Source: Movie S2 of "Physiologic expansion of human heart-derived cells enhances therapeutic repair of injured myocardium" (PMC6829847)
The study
The authors mince human heart biopsies, plate the fragments on fibronectin-coated dishes and collect the explant-derived cells (EDCs) that come out of the tissue. They compare serum-containing with serum-free, xenogen-free medium, and a standard clean room with an enclosed facility held at 5% oxygen and 37 °C, and test the cells in vitro and in infarcted mouse hearts.

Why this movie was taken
It is part of the time-lapse imaging used while setting up explant culture in the enclosed facility, where cells are harvested repeatedly by brief enzyme digestion and re-coating of the dish with fibronectin was tested. It shows plated tissue with EDCs, unlabelled, in greyscale transmitted light; no marker or colour is used. The donor tissue is probably atrial appendage in serum-free medium; the exact condition, coating, day of culture, frame interval and scale are not stated. No clock or scale bar is visible in the frames checked. The first and last frames differ in the framing of the tissue; whether the same field is shown throughout is not stated.

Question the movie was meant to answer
How do the EDCs and the plated tissue fragment behave, and do they affect each other, over time in culture?

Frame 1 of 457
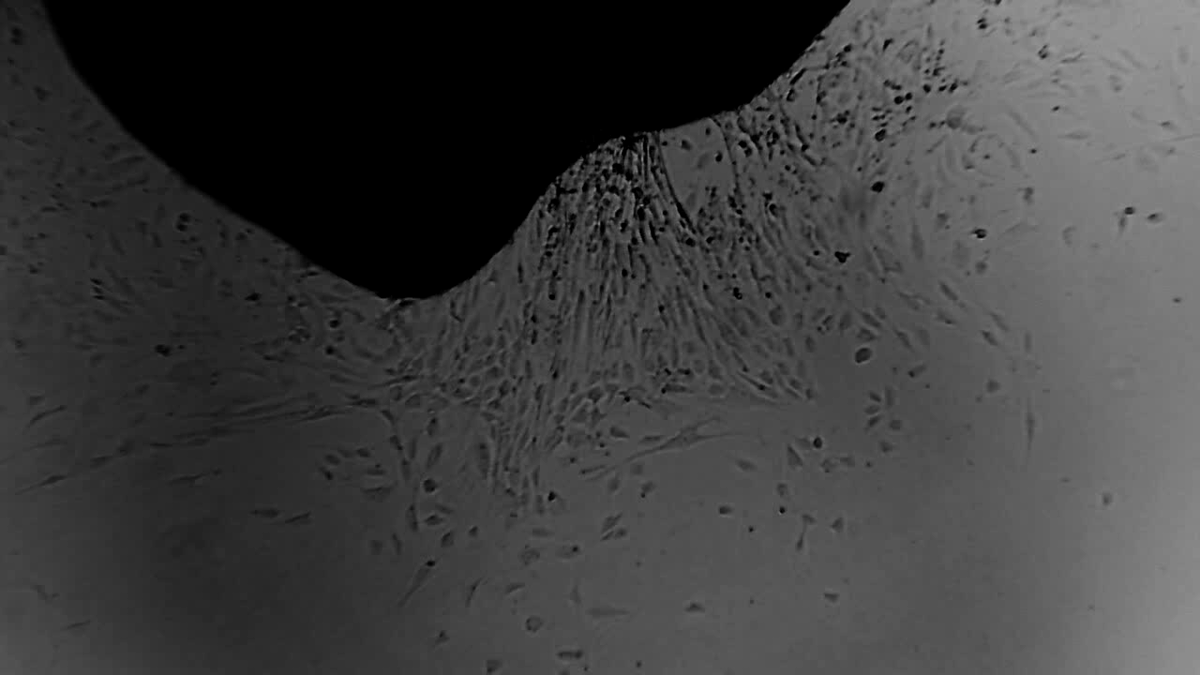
A fragment of human heart is shedding its stromal cells onto the dish, and this culture is already well into outgrowth. The tissue itself is too thick to pass light, so only its outline can be read; the explant-derived cells (EDCs) lie flat enough to show individually. In other explant cultures, EDCs are a mixed, largely mesenchymal population that leaves the cut tissue, grips fibronectin through integrins and crawls by actin-driven protrusion and myosin contraction, while division adds to their number.

Here the EDCs are densest against the fragment, especially in a fan below its notch, where spindle-shaped cells lie side by side and point away from the tissue. Farther out they are sparse, shorter and less aligned, a gradient that fits the fragment being the source. The alignment probably reflects crowding and contact guidance, perhaps also tension along cells still anchored to the tissue. Long, thin cells form strands bordering the fan. Small dark, rounded bodies near the fragment could be dividing, loosely attached or dying cells, or tissue debris; one frame cannot separate these.

The movie can now test whether influence runs both ways: the tissue supplying and guiding cells, and the cells, through their collective traction, pulling on the tissue.

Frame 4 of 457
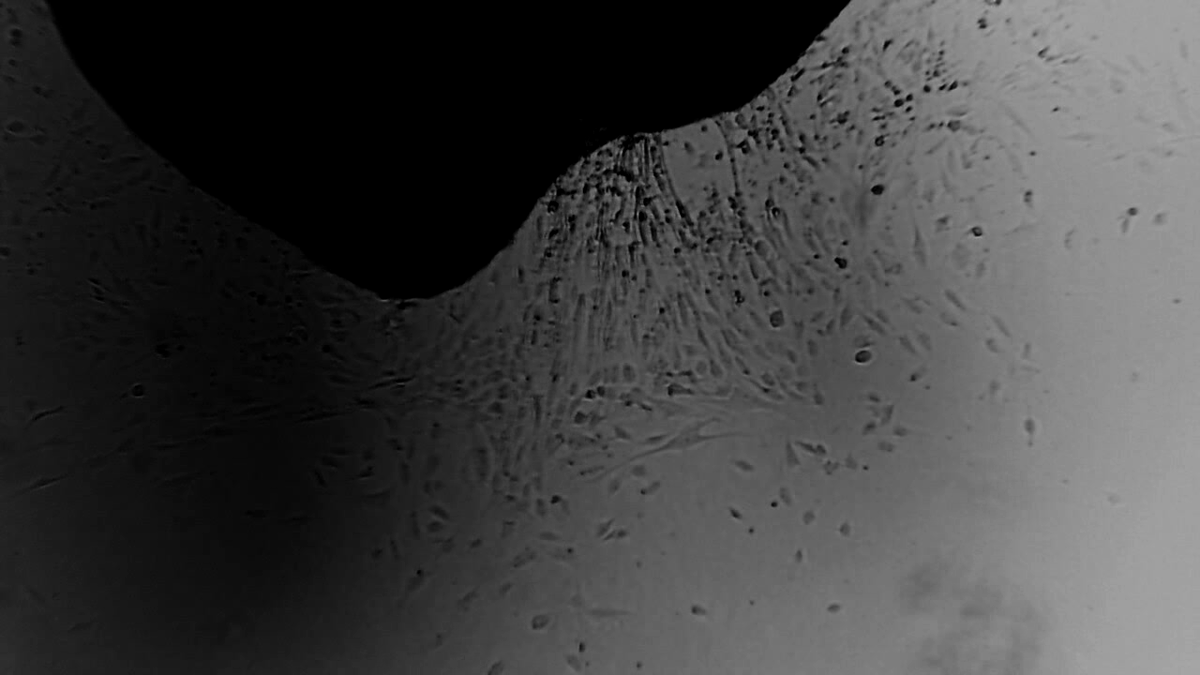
The EDCs are already rearranging individually while the tissue stays put. The fragment's edge and notch hold their outline, so any traction from the cells has not measurably moved the tissue over this short interval. Short cells beyond the fan have shifted and turned: the loose rosette on its outer side has changed arrangement, and its neighbours have new positions and shapes. This fits individual crawling, with adhesions made and released where neighbours are few.

The long strands bordering the fan largely keep their course, and the fan remains aligned away from the notch. Those elongated cells are probably held longer by end adhesions and cell contacts, though slower movement would look the same. Rounded bodies now stand out in the outer fan and in the sparse region on its other side. They could be cells rounding for division, detaching or drifting in; no daughter pair is visible. The fading of cells on that side follows uneven lighting, so it is not evidence of cell loss.

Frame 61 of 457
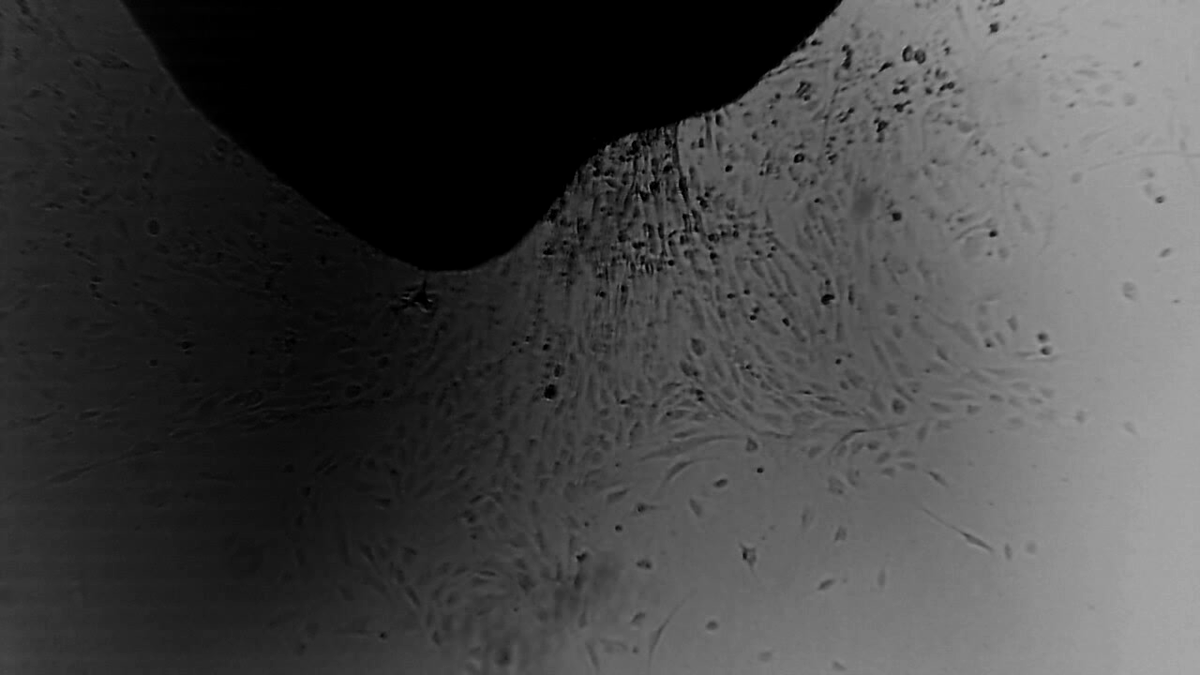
The EDCs are advancing as a more continuous sheet, and the tissue itself is now moving. The fragment's far flank and lobe shift gradually toward the fan, somewhat faster late on, while the notch hardly moves. A cell cluster is left exposed just beyond the retreating lobe, so the tissue has moved relative to the dish rather than the whole view drifting. The fragment also narrows by roughly 9% at a fixed distance behind the lobe tip, which a simple slide would not do. EDC traction could pull or pivot it about the notch, but compaction, tipping or partial detachment would look similar.

Beside the fan, cords spanning the gap between tissue and dish shift along the edge, thin out and are gone late in the interval. They probably released or were drawn in as contacts turned over, and flattened cells now occupy much of the gap. The fan's core cords persist.

Beyond the fan, formerly scattered cells are denser and align in curving streams, probably by contact guidance. Migration clearly contributes, and so does division: beyond the notch-side flank one flat cell rounds up, and two flat cells then lie end to end in its place.

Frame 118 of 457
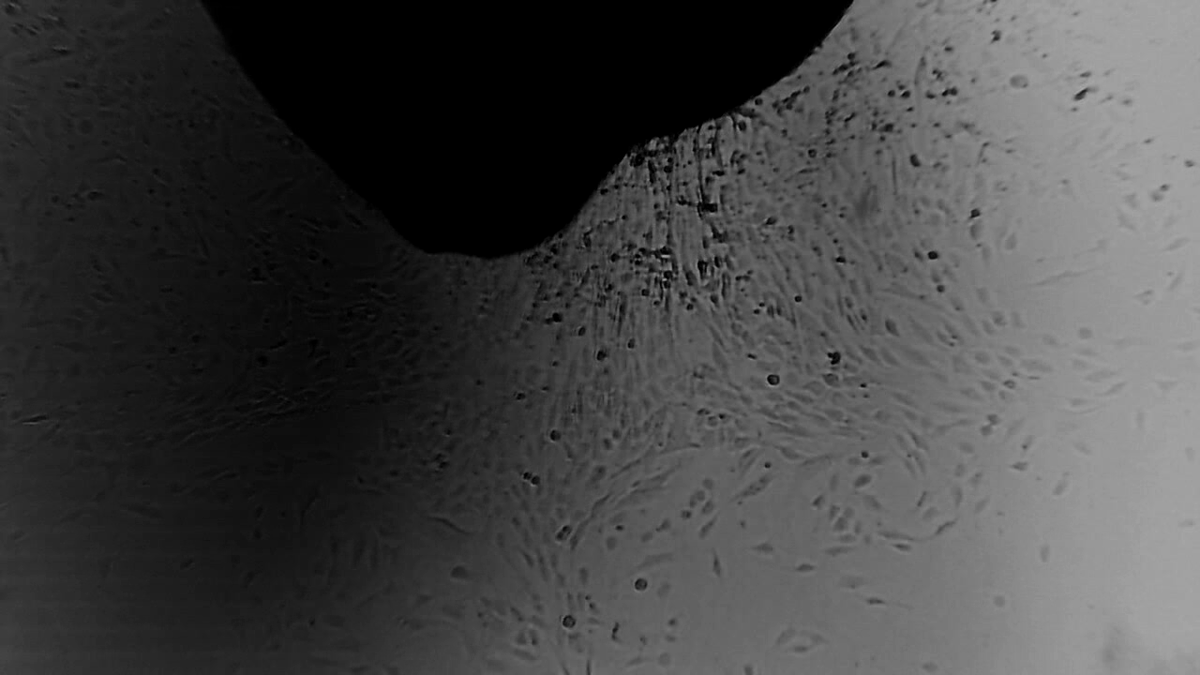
The tissue keeps moving while the EDC sheet spreads past it. The far flank travels steadily toward the fan, the lobe and notch follow by less, and the opposite flank barely moves, so the visible tissue narrows. At a fixed distance behind the lobe tip it loses a further 6% or so of its width, so compaction or tipping probably adds to the slide. The notch is not a fixed pivot as I suggested. The exposed cluster soon vanished, but the surrounding cell layer shows little common shift, so the tissue's movement is real.

The fan's roots travel with the notch, and its dark cords appear to swing from oblique to nearly perpendicular to the tissue edge, with clearer lanes between them. This fits cords tethered to both tissue and the more stationary cells below, and probably under tension, but does not show which side pulls.

At the outer front, aligned streams break into arcs and scattered cells occupy formerly sparse dish. Division can now be followed to completion: in the outer layer a spread cell rounds up, splits into a touching pair and leaves two flat cells in its place, and a similar sequence follows on the sparse dish beyond the notch-side flank. EDC number therefore grows by mitosis as well as by emigration.

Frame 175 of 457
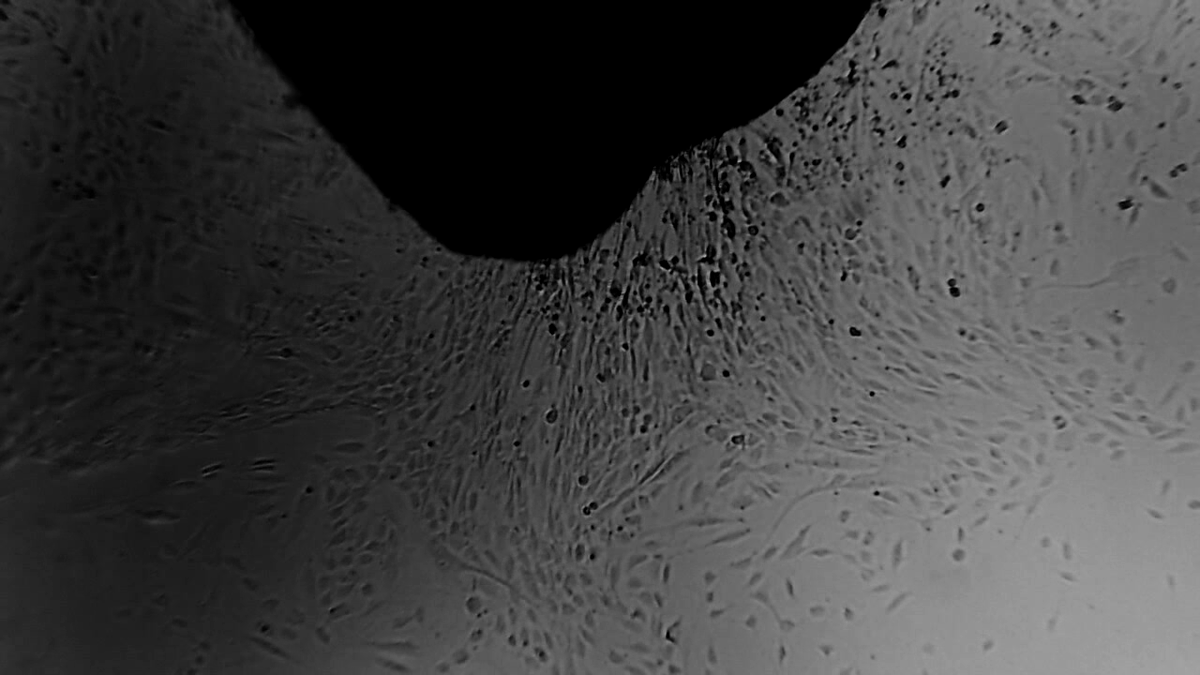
The fragment now slides as a unit while EDCs keep streaming away from it. Both flanks, the lobe and the notch move toward the fan side by broadly similar amounts; the far flank slows through the interval while the notch keeps its pace, and compact bodies beyond the notch-side flank stay almost in place. The earlier narrowing has nearly stopped, so I no longer favour steady compaction; translation of a loosely held fragment fits better. EDC traction is a plausible cause, though simple loosening remains possible.

The fan's straight cords become shorter and less distinct, replaced by many separate spindle cells over a wider front, probably as tethers turn over. Farther out, EDCs lengthen and align into an outward stream. Ahead of the sheet, one broad cell advances away from the tissue and ends with a thin trailing process, consistent with crawling and incomplete rear release.

Cells in the outer layer continue to divide: one rounds, shows as a touching pair and is replaced by two flat neighbours within a few images. Other dark bodies persist and shift slowly among the cells, more like dead cells or debris than mitoses.

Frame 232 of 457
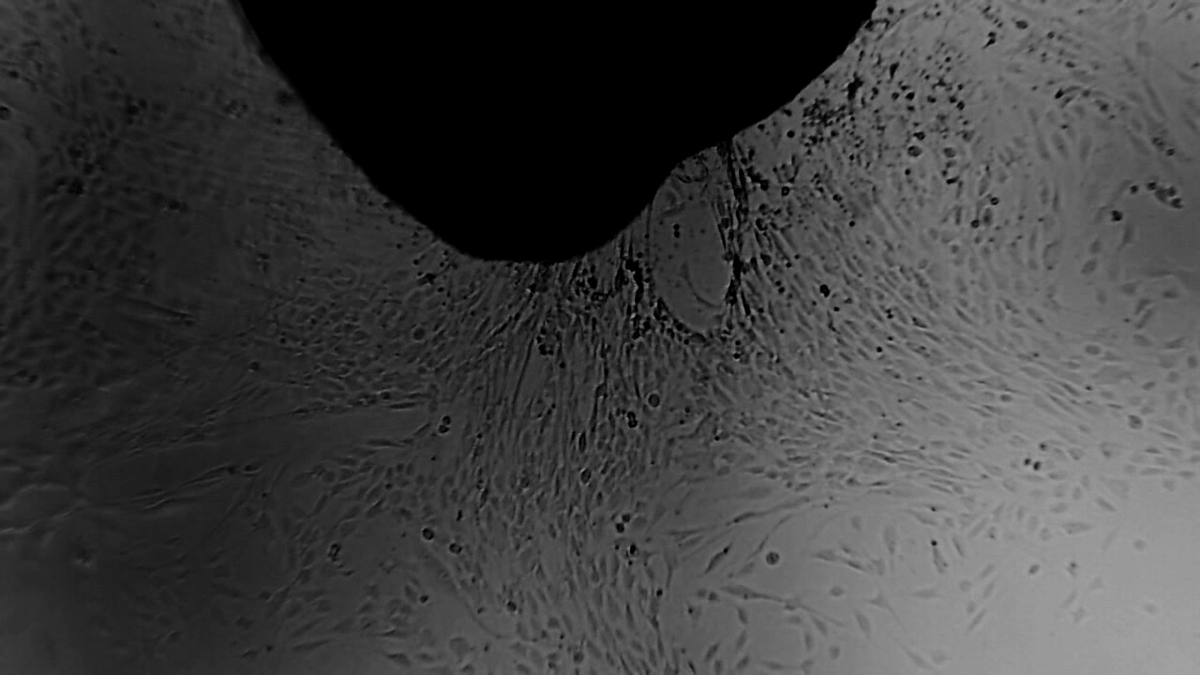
The EDC layer is opening just below the notch while the fragment's slide has almost stopped. Small gaps between cords come and go at first. Late on, two neighbouring slits widen on either side of a single cord, then abruptly merge into one large oval clearing with a smooth, rounded far edge and dark cells bundled along both flanks. The thin curved strand left inside is that dividing cord, with a few round bodies beside it. This fits contractile cells losing hold locally, so the layer retracts and tension concentrates in the surviving cords, which still span from tissue to sheet. In smooth-muscle sheets, contractile force alone can open such holes (PMC10008632); here, cells crawling out or dying could also contribute. Because the tissue barely moves as the gap opens, tissue displacement is unlikely to have torn it. Cords are thus re-forming at the fan's root, not just dispersing as I described.

Farther out, the sheet remains intact and fills in, with aligned cells crowding into the formerly sparse area outside the fan. Division helps: at the outer front a spindle cell rounds up, becomes a pair, and its two flat daughters move apart.

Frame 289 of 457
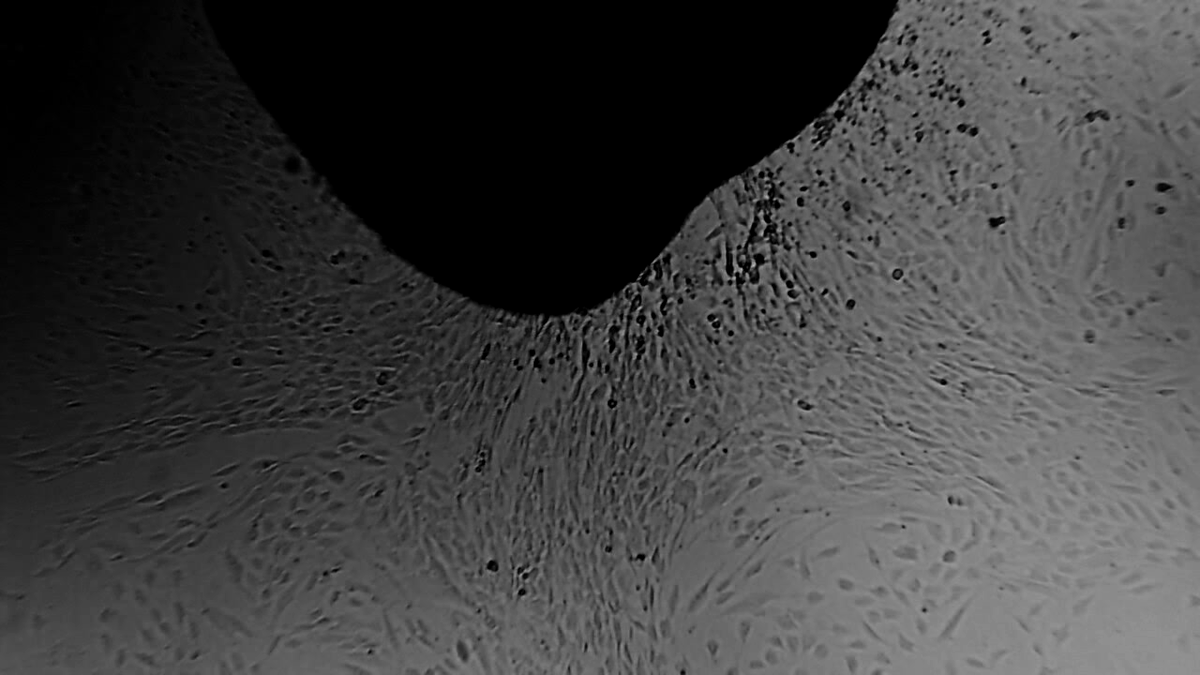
The fragment is moving again, now advancing onto its own outgrowth rather than sliding sideways. Its lobe and notch barely shift at first, then move steadily into the fan, while dark bodies among the cells beyond the notch-side flank stay almost in place, so the view is not simply drifting. As it advances, the clearing's smooth edge breaks up and the gap closes, mostly before the faster movement, so the EDCs probably filled it themselves by crawling and spreading. That makes it a transient opening, not lasting cell loss.

The long, branched cords at the notch shorten into compact dark clusters as the tissue approaches. Movement along their axis strengthens the case that contractile EDCs are hauling in the tissue, though cords could also slacken as a loose fragment settles or spreads.

Farther out, EDCs keep aligned streams and fill more of the sparse dish. On the opposite side, an abrupt focus and lighting change prevents judging cell gain or loss.

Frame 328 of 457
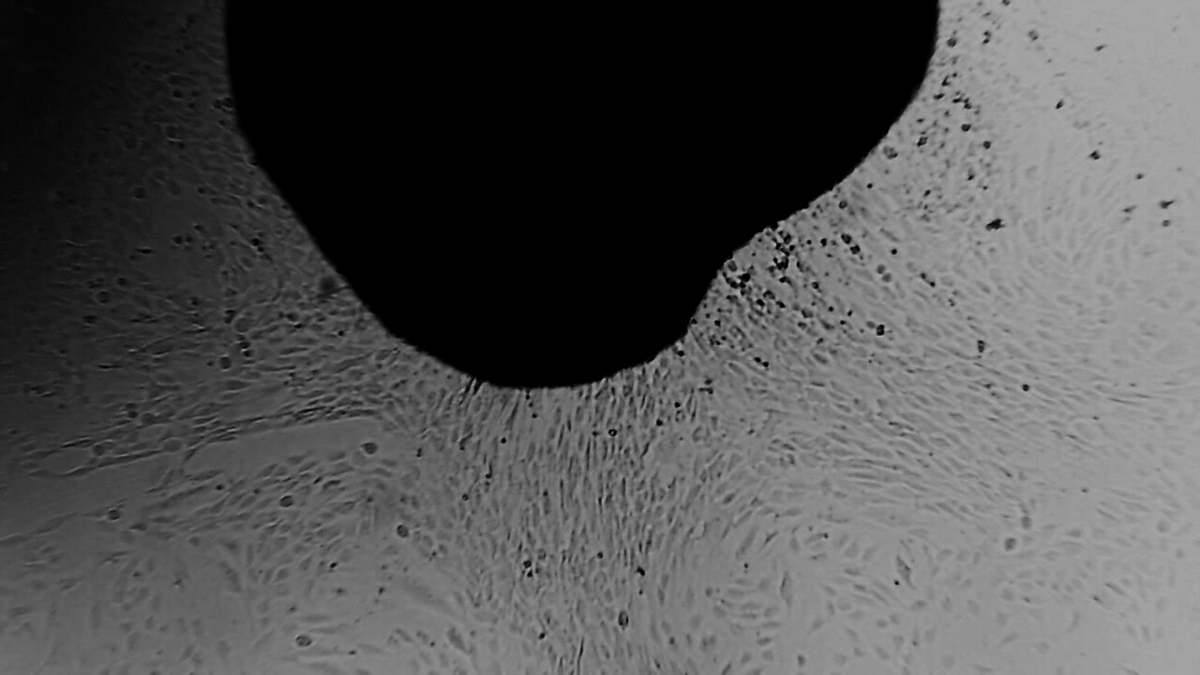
The fragment is riding over its own outgrowth, and it is speeding up. Its lobe moves slowly into the fan at first, then over half again as fast by the end, while dark bodies in the layer beyond the notch-side flank barely shift. A dark body beside the opposite flank slips forward along the tissue edge almost twice as far as the lobe, so it is probably a loose cell clump or debris rather than a mark of how the fragment moves.

The EDCs ahead of the lobe do not pile up or buckle. They keep their alignment as the tissue covers the fan's roots, so the fragment probably slides over a well-attached layer instead of ploughing it.

The notch cords thicken, kink into a branched cluster, then break into compact round bodies as the gap closes. Taut cables should stay straight, so this weakens my idea that these cords haul in the tissue; traction from cells hidden beneath it, or simple loosening, remains possible.

Beside the fan, a smooth-edged, nearly cell-free strip stays in place, bordered by aligned cells probably under tension. Division continues within the dense sheet: several cells round up, split into touching pairs and blend back among flat neighbours.

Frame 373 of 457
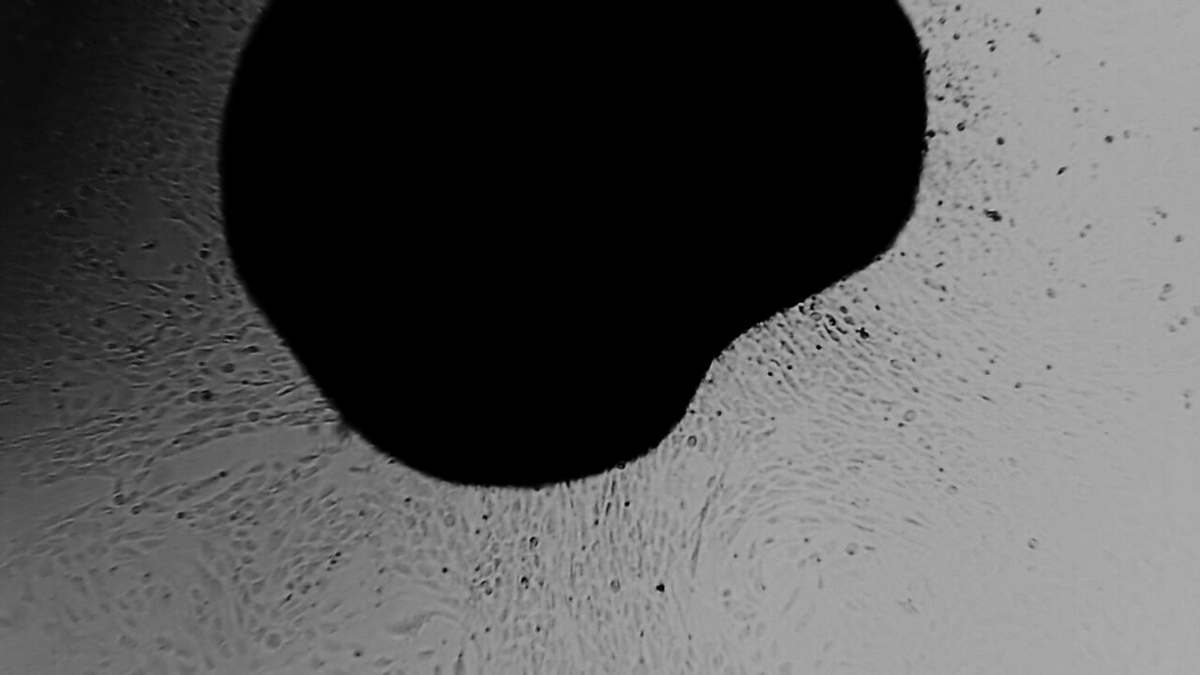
The fragment keeps riding over its outgrowth as one body. Lobe, notch and notch-side shoulder advance by similar amounts at a nearly steady pace; the jumps seen in single images come with regular longer gaps in the recording, so they are not stick-slip. A dark body in the layer beyond the notch-side flank stays nearly still. The tissue's width hardly changes and its flanks now curve inward behind, which argues against spreading. Traction by hidden EDCs or loosened attachment could each drive this.

The EDCs ahead stay flat and aligned, so the layer still isn't ploughed up. At the notch, some round bodies keep pace with the edge, probably clinging to the tissue or swept along, and the cluster thins as tissue covers the area. Beside the fan, cells form clearer curved streams, and the smooth-edged strip persists though the tissue reaches its inner end.

In the sheet below the notch, cells keep dividing: single cells round up, become touching pairs in the same spot and flatten again. Late fading beyond the notch-side flank follows brighter lighting, not demonstrable cell loss.

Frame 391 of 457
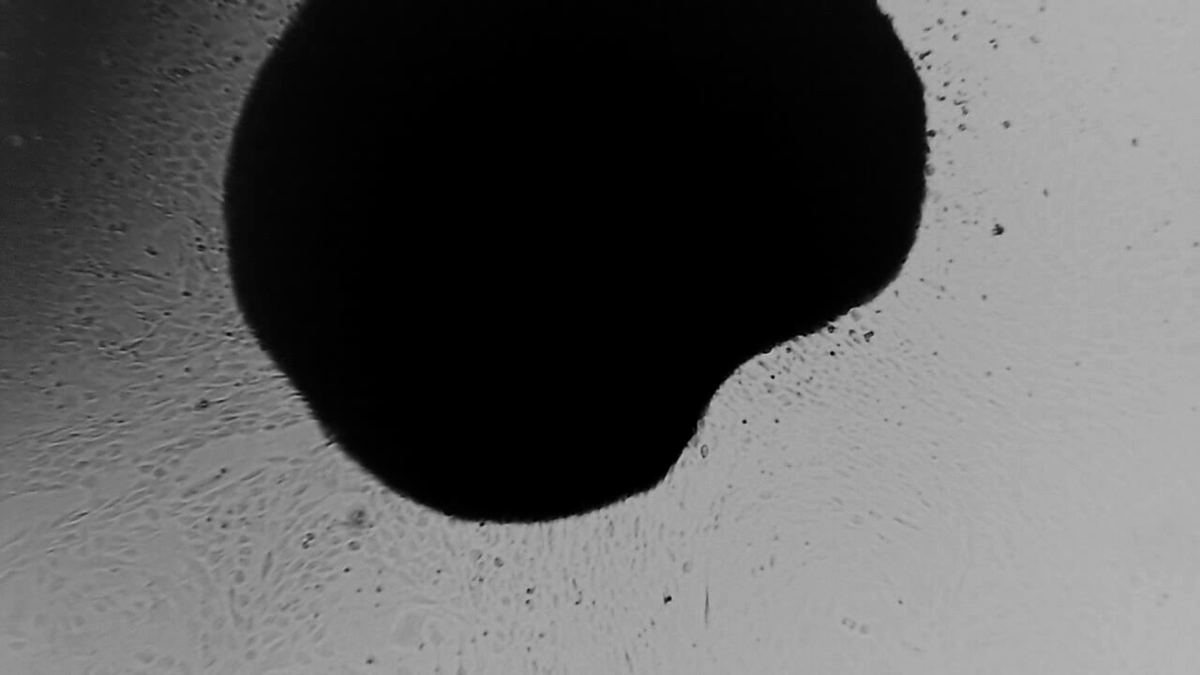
The fragment keeps riding over its outgrowth at the same pace as before. Lobe, notch and shoulder move forward together at nearly constant tissue width, so this is still transport of a whole body; the one large step coincides with a longer gap in the recording. The texture of the surrounding cell layer hardly shifts, so nearly all of the advance is real. A few dark bodies beyond the notch-side flank creep individually, one by nearly half the tissue's distance, so they are poor landmarks. The EDCs ahead stay flat and aligned, and many round bodies at the notch disappear as tissue reaches them, probably covered or moved.

The dark body at the lobe's flank away from the notch, now blurred, pulls ahead of the tissue edge. Being out of focus, it probably lies above the sheet: a shed cell clump or debris rolling or carried by fluid, since crawling cells would stay flat.

Beside the lobe's notch-facing edge, a rounded cell holds its place, becomes a touching pair, then is no longer distinct before the tissue arrives, as expected if the daughters flatten. EDCs therefore still divide close to the advancing tissue. The final fading of the sheet tracks fluctuating contrast, not demonstrable cell loss.

